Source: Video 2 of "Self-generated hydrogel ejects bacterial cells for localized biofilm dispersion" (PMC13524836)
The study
The authors grow large B. subtilis NCIB 3610 biofilms in a microfluidic chamber 6 µm high (effectively two-dimensional), starve them temporarily, return nutrients, and film over days how cells leave the community.

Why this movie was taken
Biofilms contain two mutually exclusive cell types, motile cells and matrix-producing cells, and the authors wanted to follow both over time. A wild-type dual-reporter strain is filmed with a 10x objective in a field at the biofilm edge. Left: phase contrast. Middle: Phag-yfp, a transcriptional reporter of the motile cell state (orange). Right: PyqxM-mCherry, a transcriptional reporter of matrix cells (green). The three panels show the same field. The general protocol is about 30 h growth in MSgg medium, 16 h without carbon and nitrogen sources, then MSgg again. The printed clock runs from 66.0 to 78.4 h, about 0.2 h per frame (methods state 15 min); its zero point is not stated. Scale bar 100 µm.

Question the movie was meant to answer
Where are the cells expressing each reporter, and how do their distributions and the biofilm edge change over time?

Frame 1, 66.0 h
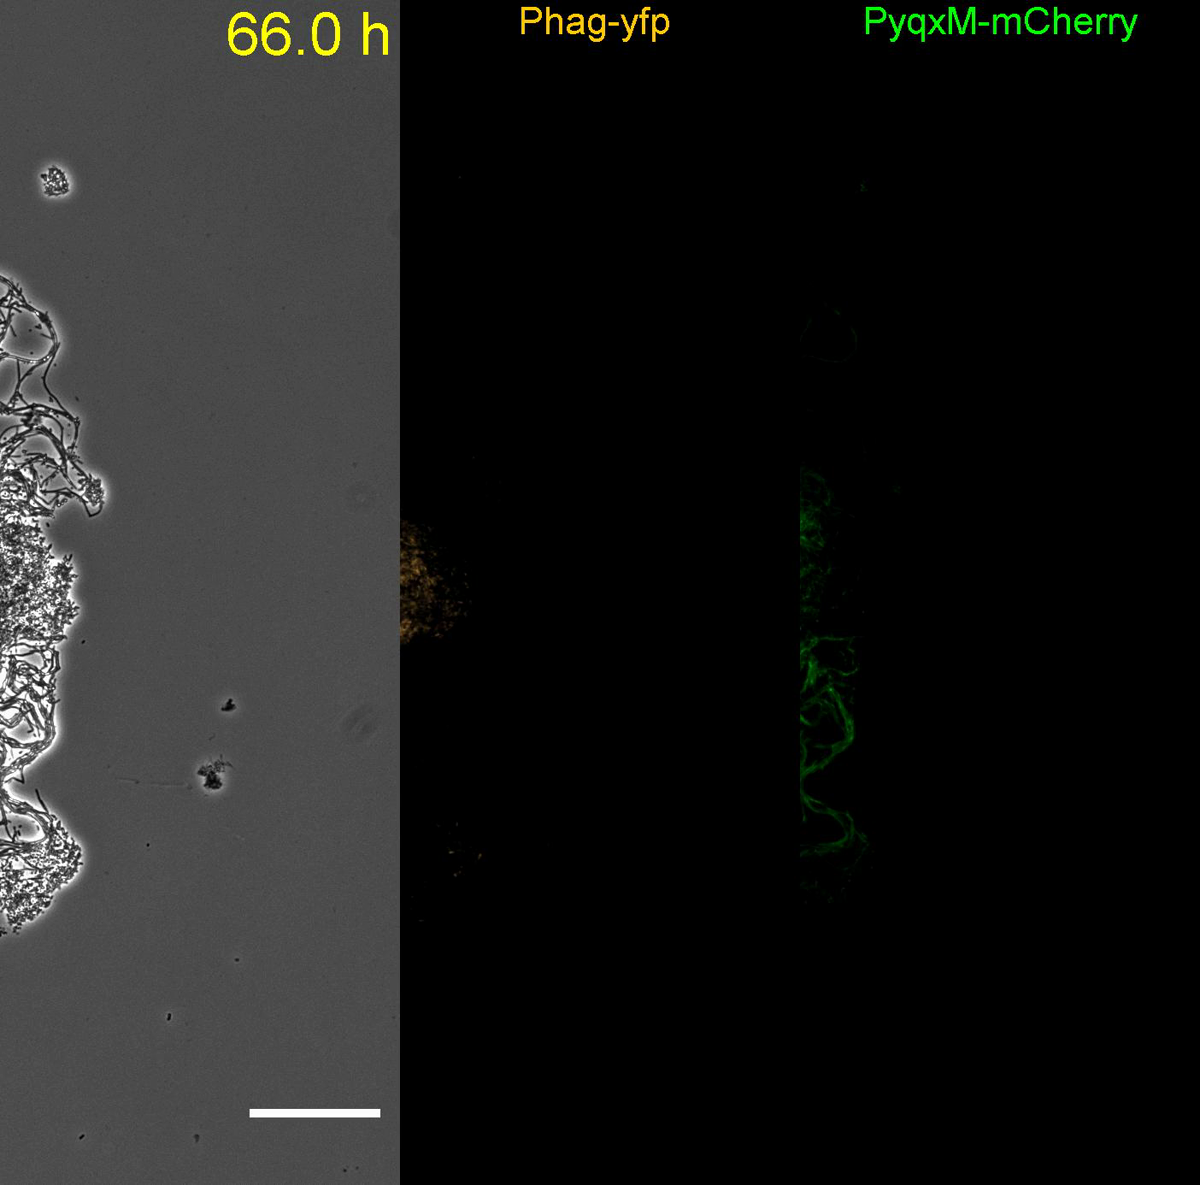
At its edge, this biofilm is a mosaic of two cell states held in place by shared matrix. In motile cells, the sigma factor SigD drives *hag*, which encodes flagellin, and autolysins that separate daughter cells, so these cells are short and single. In matrix cells, SinR no longer represses the *yqxM* (*tapA-sipW-tasA*) operon, whose products build TasA fibres, while SlrR with SinR shuts off *hag* and autolysin genes, so siblings stay joined in chains. This is known from earlier work and explains why the states exclude each other. The experiment asks which state stays and which leaves once starvation has ended. The clock's zero is unstated, but a companion wild-type movie whose printed clock also starts at 66.0 h shows cells streaming out within half an hour, so this frame is probably after nutrients returned.

Here, the states already occupy different neighbourhoods. PyqxM-mCherry marks looping, bundled chains along the lower margin and weaker patches higher up. Phag-yfp marks the inner part of a dense cluster of short cells mid-edge, with a few expressing cells in the lower lobe. The cluster's outer 30 to 40 µm consists of equally short cells with little signal from either reporter; in growing cultures, too, many wild-type cells express neither *hag* nor *tapA* (PMC6123443). Faint PyqxM specks lie among the Phag cells, so the cluster is not purely motile. The uppermost chains barely report PyqxM, so chain form and current promoter activity do not match perfectly. The medium beyond holds only scattered cells and small clumps, so there is no sign yet of mass departure.

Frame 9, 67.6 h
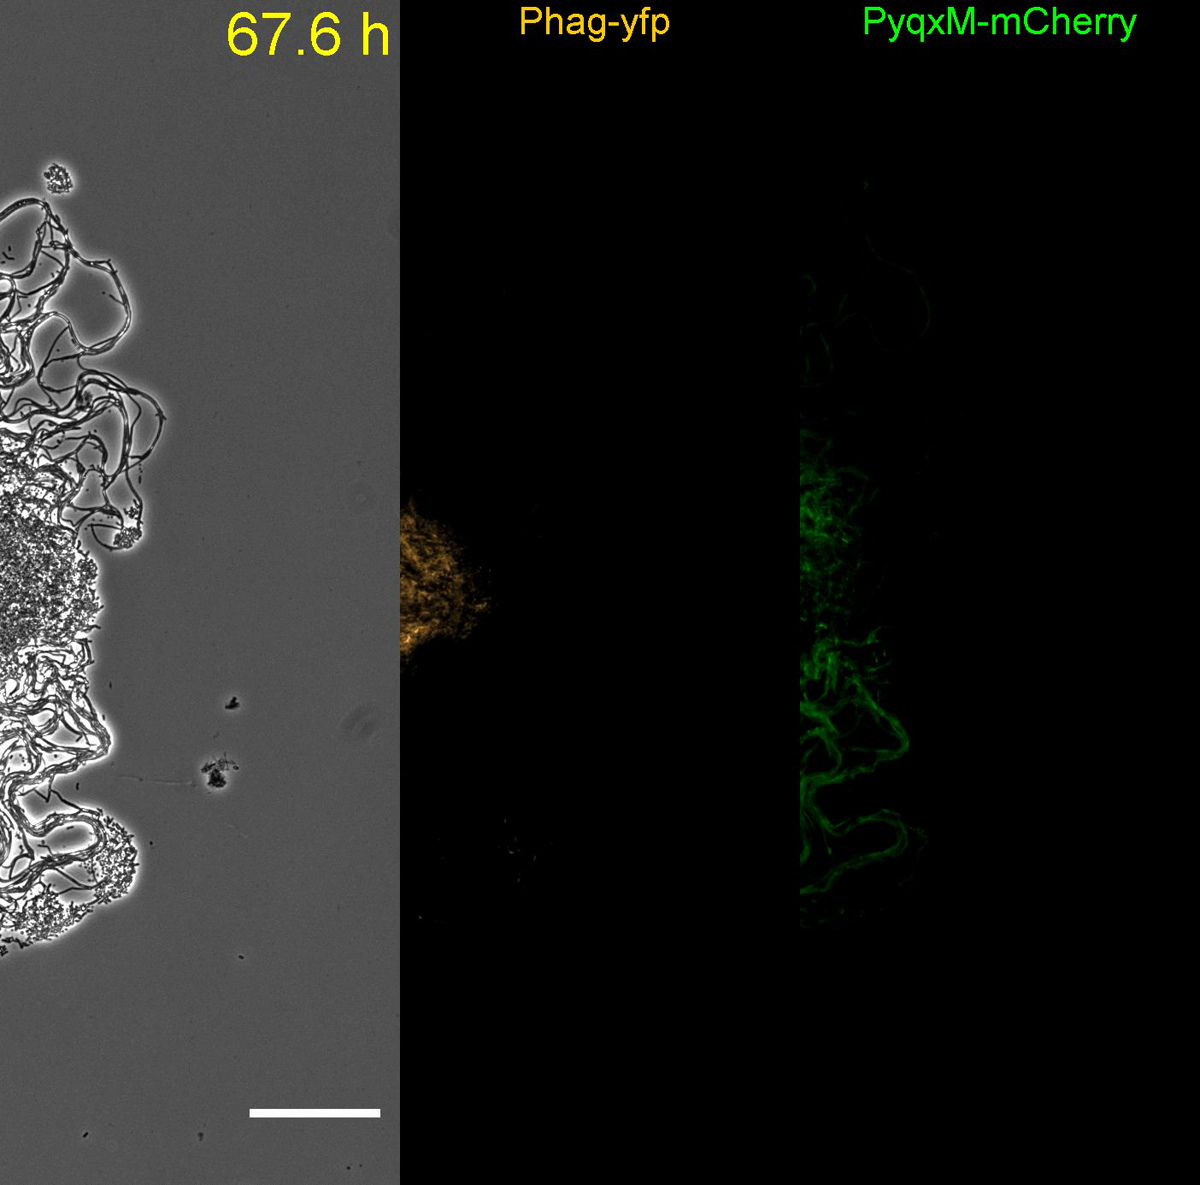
The biofilm is growing at its edge, which supports the earlier inference that nutrients are back, and the two states expand differently. Matrix cells stay joined after division, so new length accumulates within each chain. In another chaining *B. subtilis* strain, growing chains buckle once they pass a critical length (PMC6533293), and the anchored bundles here probably do the same: their loops bow outward by about 35 to 65 µm above the motile cluster and about 45 µm below it. The compact cluster's outer face advances more modestly, about 15 to 20 µm. The cluster moves as one body, with Phag-expressing cells and the dim short-celled rim both travelling outward at about 13 µm/h, and more motile cells enter the field behind them. The cluster is therefore being pushed from deeper in the biofilm as well as multiplying here.

Both reporters gain area and brightness while keeping their neighbourhoods, as expected if daughters inherit their parents' state. Phag-yfp brightens in two ways: a patch followed as it moves gains signal, and the cells arriving behind it are brighter still. PyqxM-mCherry strengthens along the lower bundles but stays faint in the upper chains, so vigorous chain growth does not require strong current PyqxM expression. The lower lobe's short cells mostly lack strong Phag signal, so short shape alone does not identify motile cells. The surrounding medium gains no obvious population of departing cells.

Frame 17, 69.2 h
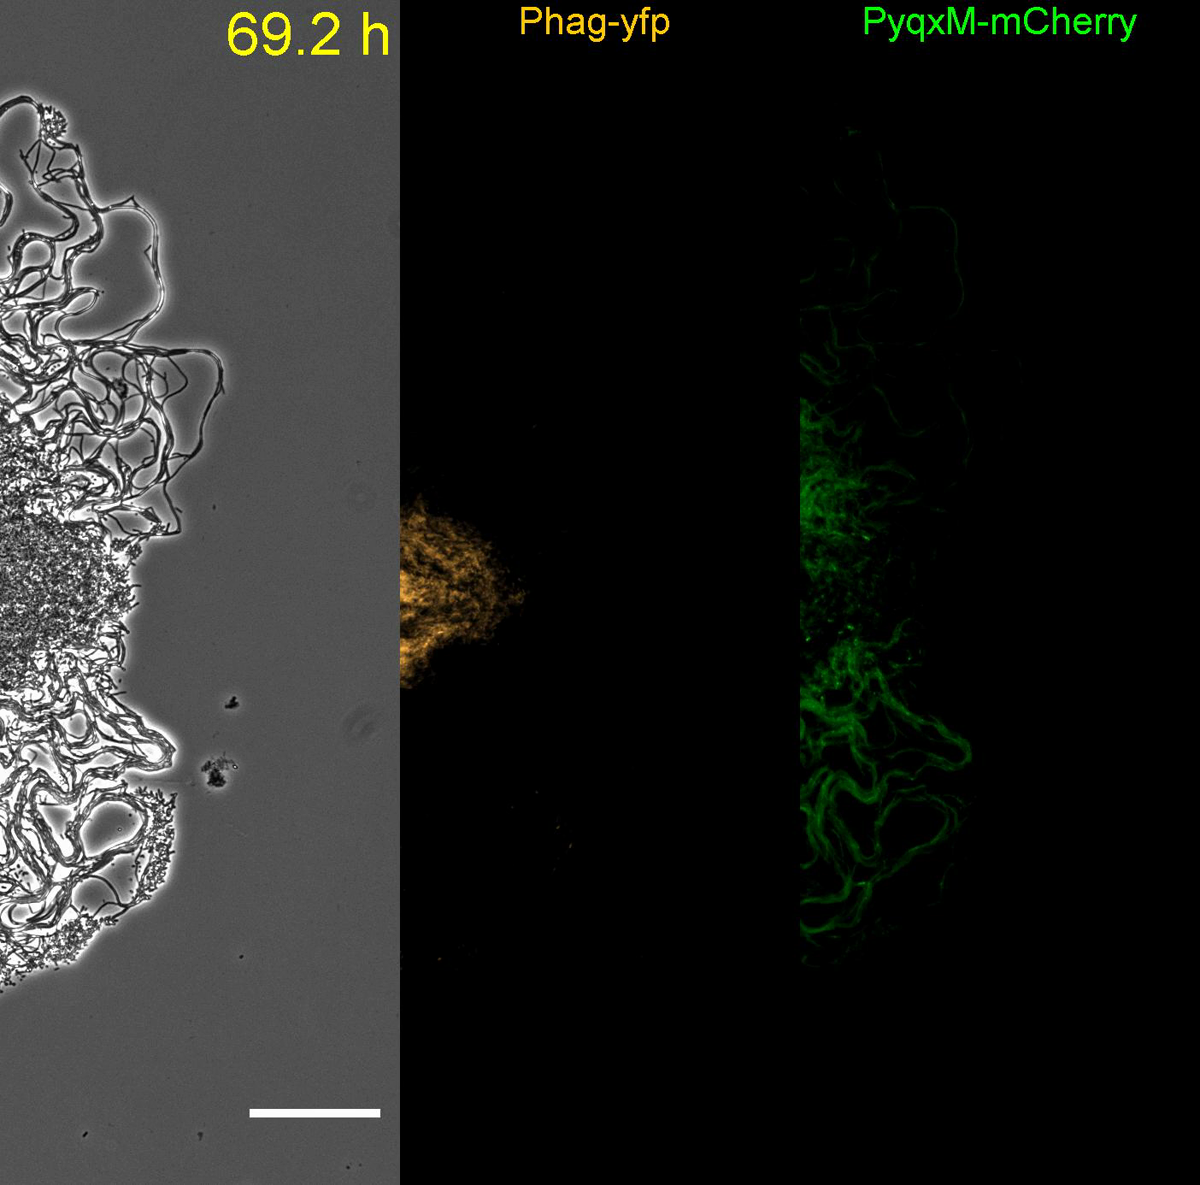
Expansion still outpaces any loss of cells, and turning on *hag* has not yet meant leaving. The Phag-yfp cluster is brighter and its front has advanced about 25 µm while staying compact, so its cells are still confined by packing, matrix or incomplete flagellar function. The brightening is largely supplied from behind: patches already in view gain signal by roughly a quarter to a half as they move, whereas newly entering cells are about twice as bright as those that entered 1.6 h before. Swimmers could escape unseen between frames, but the cluster shows no thinning or holes.

Matrix chains move the margin faster. The weakly reporting upper loops and PyqxM-reporting lower loops bow out about 25 to 60 µm, least in the lowest lobe, and the uppermost chains extend about 80 µm along the edge. This widening supports growth-driven buckling. The chains also carry neighbours: the clump beyond the top is displaced as the chains reach it, and the lower lobe's short cells ride as a rim on an expanding loop. Near 68.4 h, a hooked chain opens against the motile cluster, leaving its clump of short cells at the cluster's flank.

PyqxM-mCherry is now slightly clearer in the upper chains, so some probably retain or resume matrix expression. In the inner upper flank, matrix already moves outward at only about 7 µm/h, roughly half the speed of the neighbouring motile cells.

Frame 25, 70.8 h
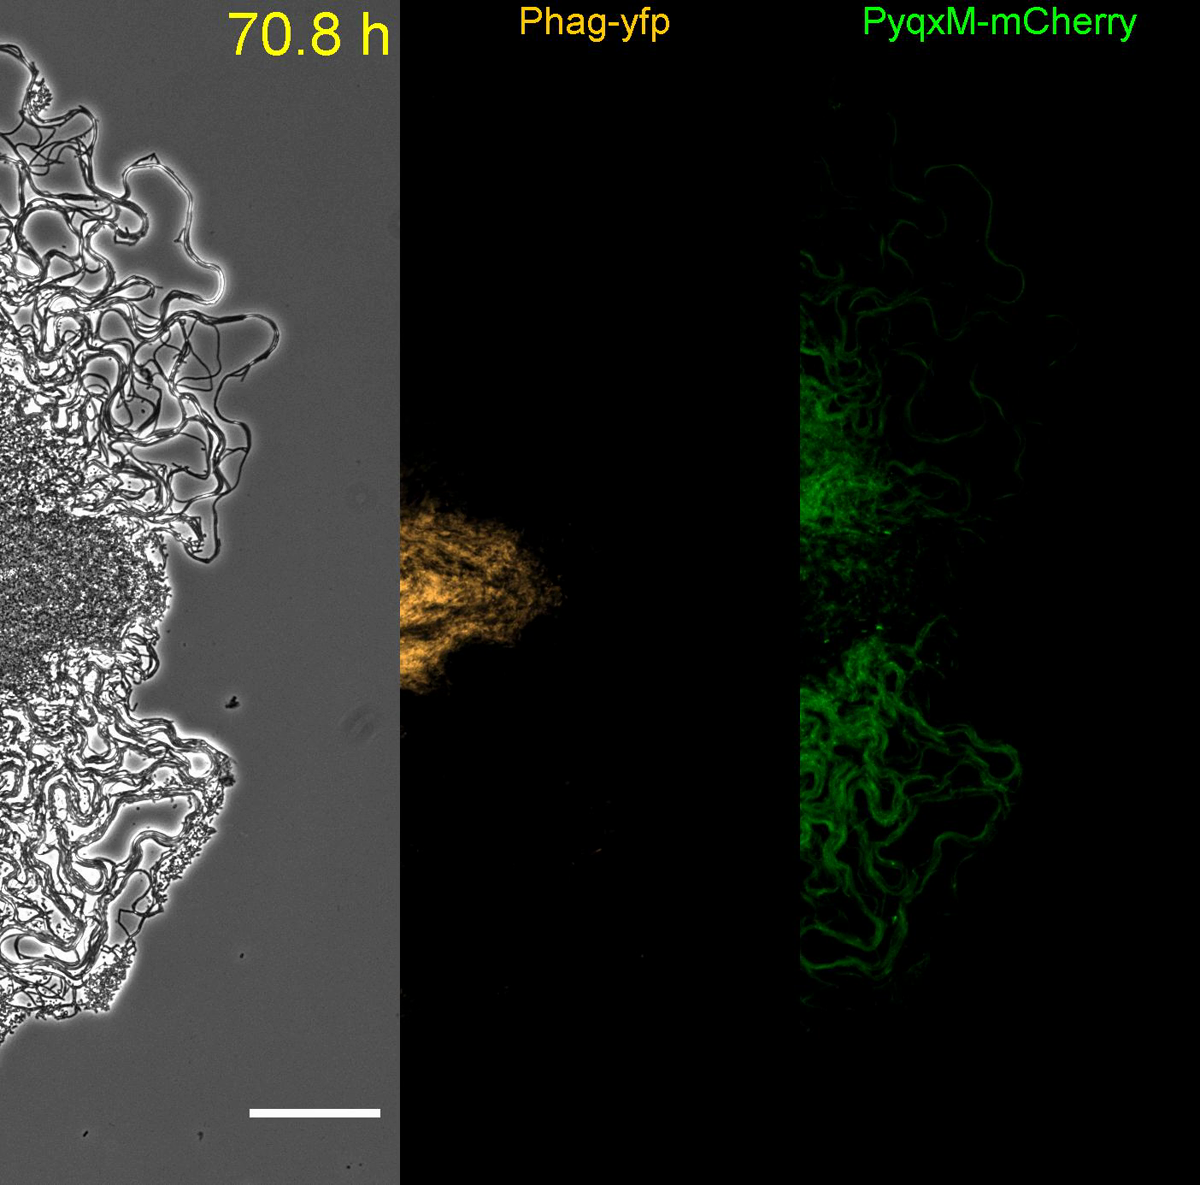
The two states still expand together, with retention rather than departure dominating. The motile domain's front advances steadily by about 27 µm and shows no holes. Phag-yfp rises again mainly because brighter cells are pushed in from deeper in the biofilm: patches already in the lobe gain only modestly as they move, while the cells now entering are nearly twice as bright as those that entered 1.6 h earlier. Somewhat over half of the lobe's area gain is accounted for by this inflow and the rest by expansion in view, consistent with cell multiplication. The expressing cells form streaks pointing outward, as expected if they are funnelled between flanking matrix chains; the chain just above now droops around the cluster's shoulder.

Most matrix loops move outward about 20 to 45 µm, and the lowest lobe only about 15 µm. The broad upper arch folds into an S, and the lower bundles become more sinuous as the spaces between them narrow, as expected when linked cells add length faster than the edge makes room. Deeper in, both flanks slow to about 6 to 8 µm/h, half the motile domain's speed. The lower loop also runs into the loose clump outside and pushes it slightly outward. The few Phag-expressing cells in the rim travel with that lobe, so they remain retained.

PyqxM-mCherry strengthens in both flanks. Above the motile core, it overlaps a dense, granular zone of short-looking cells, which may be tangled short chains or former matrix cells retaining stable mCherry.

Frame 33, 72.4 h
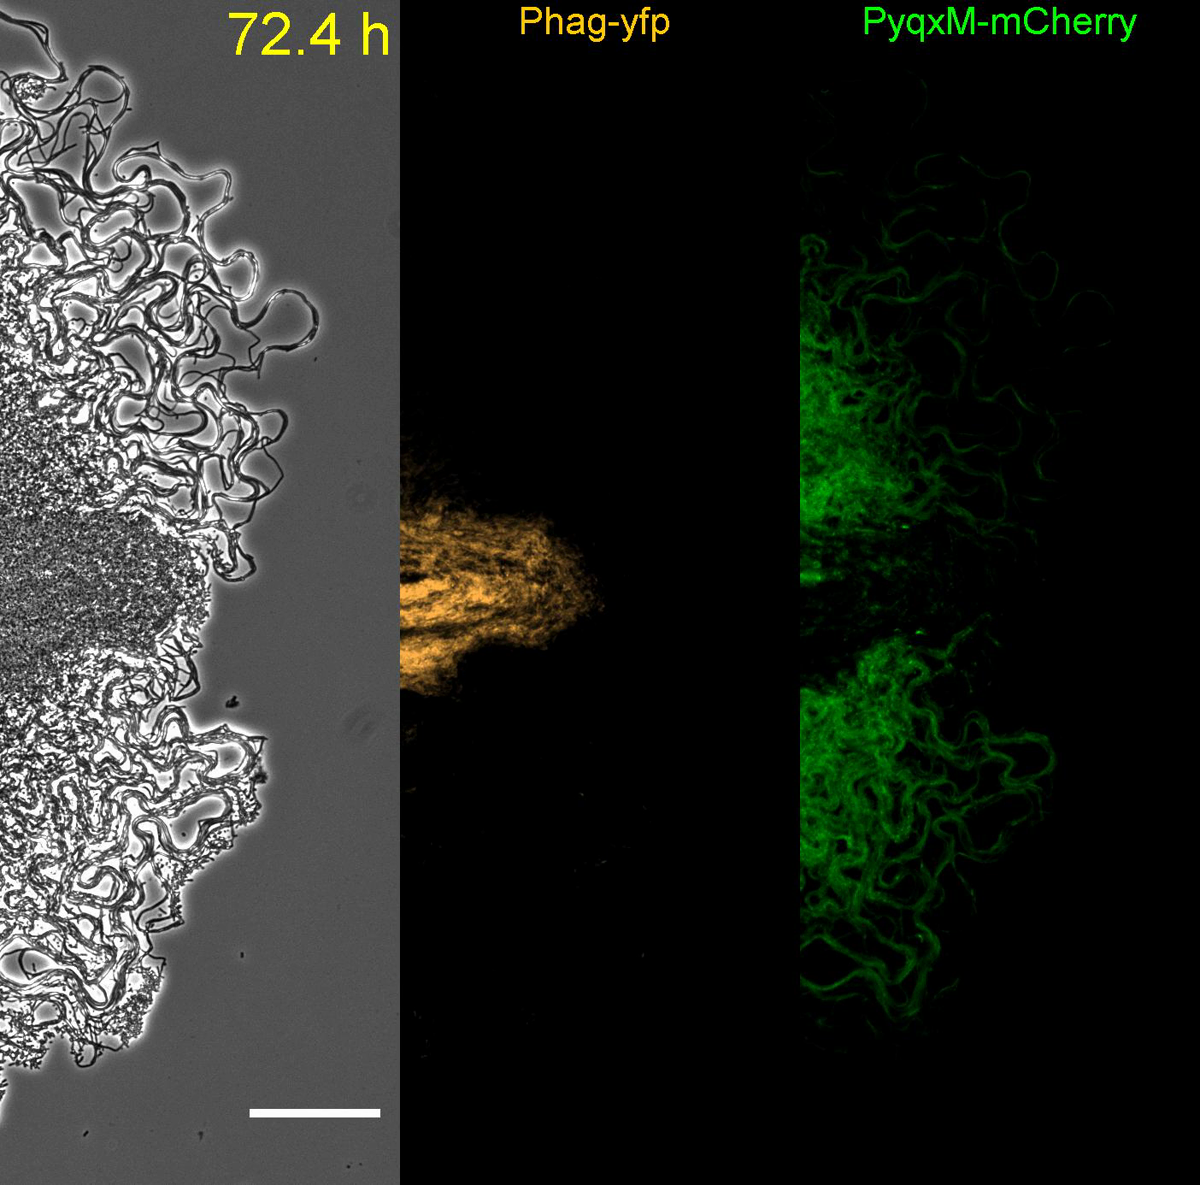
The motile domain is now sliding outward past its matrix flanks. Its cells move at about 16 to 22 µm/h while the inner parts of both flanks move at only about 5 µm/h, so a shear boundary has formed between the two states. The motile front pushes out about 33 µm, still with no thinning or holes. Phag-yfp brightens within the domain chiefly because bright cells that entered earlier are carried forward; patches followed over this interval barely change, so *hag* expression in them has levelled off rather than declined. The outward Phag streaks lengthen, consistent with cells being channelled between the flanks.

The matrix edge advances about 20 to 30 µm, less than in the previous interval. Chains are probably still elongating, but more of the new length goes into folding: the broad upper arch crumples into smaller bends and its neighbour pinches into a narrow-necked loop. The lower loop carries the attached clump outward.

Deeper in both flanks, gaps between chains fill and the texture becomes granular while PyqxM-mCherry strengthens, especially in the inner lower flank. Packed growth explains this, though chains may also be breaking into shorter pieces; stable mCherry cannot distinguish current transcription from inherited protein. Within the motile domain, the faint PyqxM specks fade as their cells move outward, probably by dilution in motile descendants, while a PyqxM-bright streak is carried in from deeper in the biofilm. Few cells collect in the medium outside.

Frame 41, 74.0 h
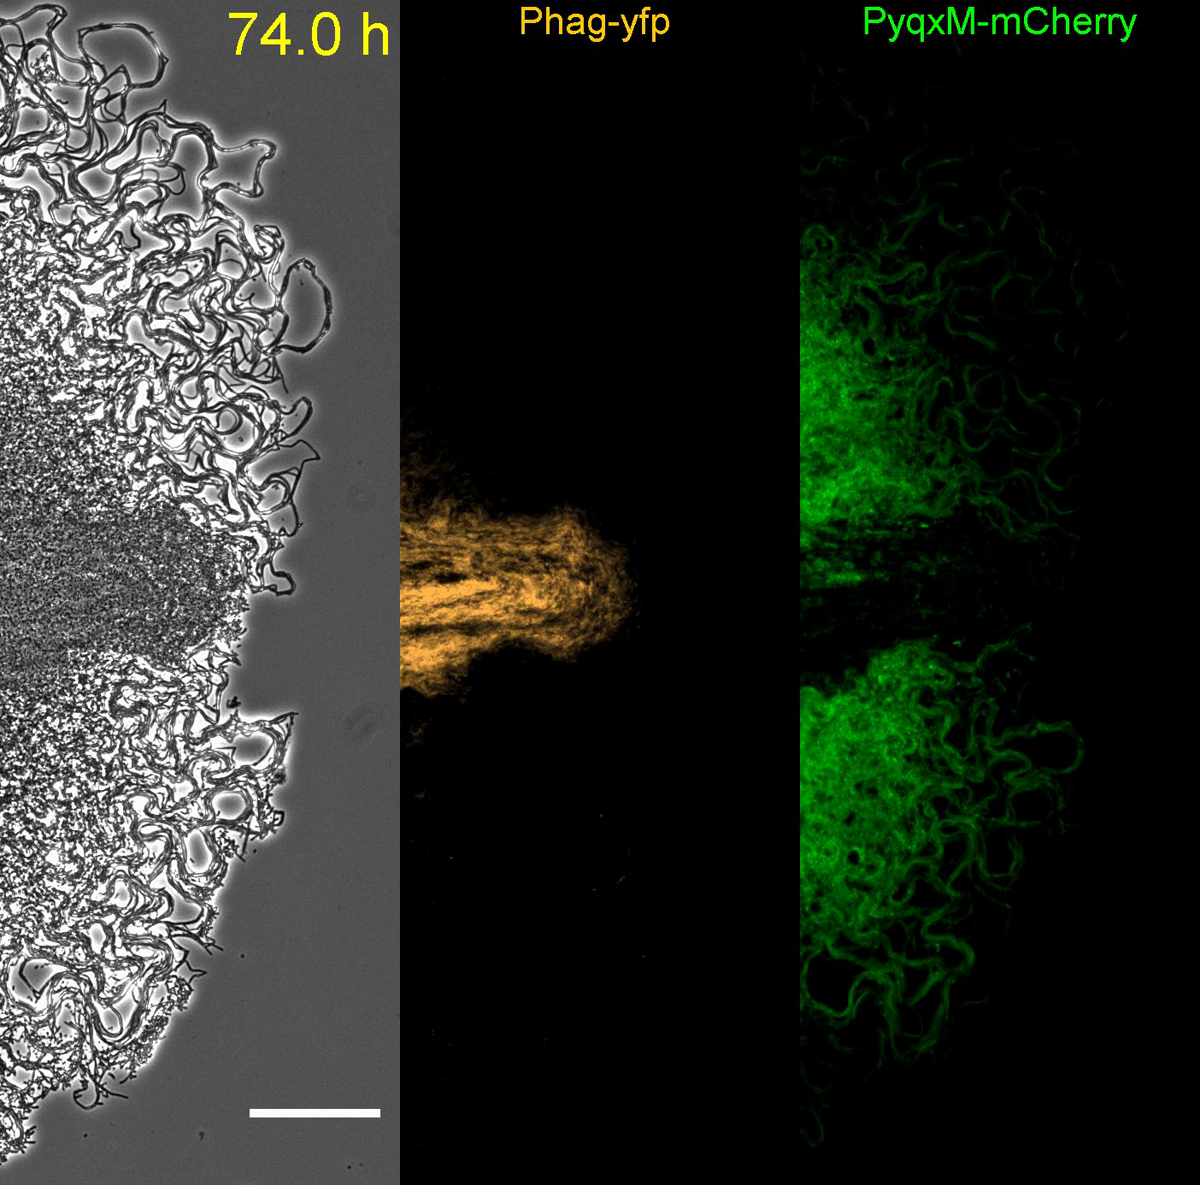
The motile domain is still being extruded as a packed mass rather than dispersing: its front moves out about 31 µm, similar to before, and stays densely filled. Its cells travel at about 16 to 22 µm/h, while the inner flanks beside them creep at about 3 to 6 µm/h. The Phag-yfp streaks straighten and lengthen, as expected if motile cells supplied and multiplying deeper in push their neighbours outward. One dark gap in the Phag signal becomes clearer but is not a vacancy, because cells still pack it and a PyqxM-mCherry streak lies there. Once fully in view, the streak is about 30 µm long and hardly lengthens as it rides outward with its neighbours. It is probably a small matrix lineage carried by the flow, showing the two states excluding each other even inside the motile domain.

Most lower matrix loops advance about 17 to 22 µm, clearly less than the motile front. Above it, loops next to the motile shoulder gain about 30 µm, but the large bulbous loop gains only about 10 µm and stretches along the edge as its neighbours crowd its base. Behind the loops, the packed, granular zone spreads outward in both flanks with strengthening PyqxM-mCherry, so loss of visible chain outlines has not meant loss of the matrix reporter. The medium remains almost empty of departing cells.

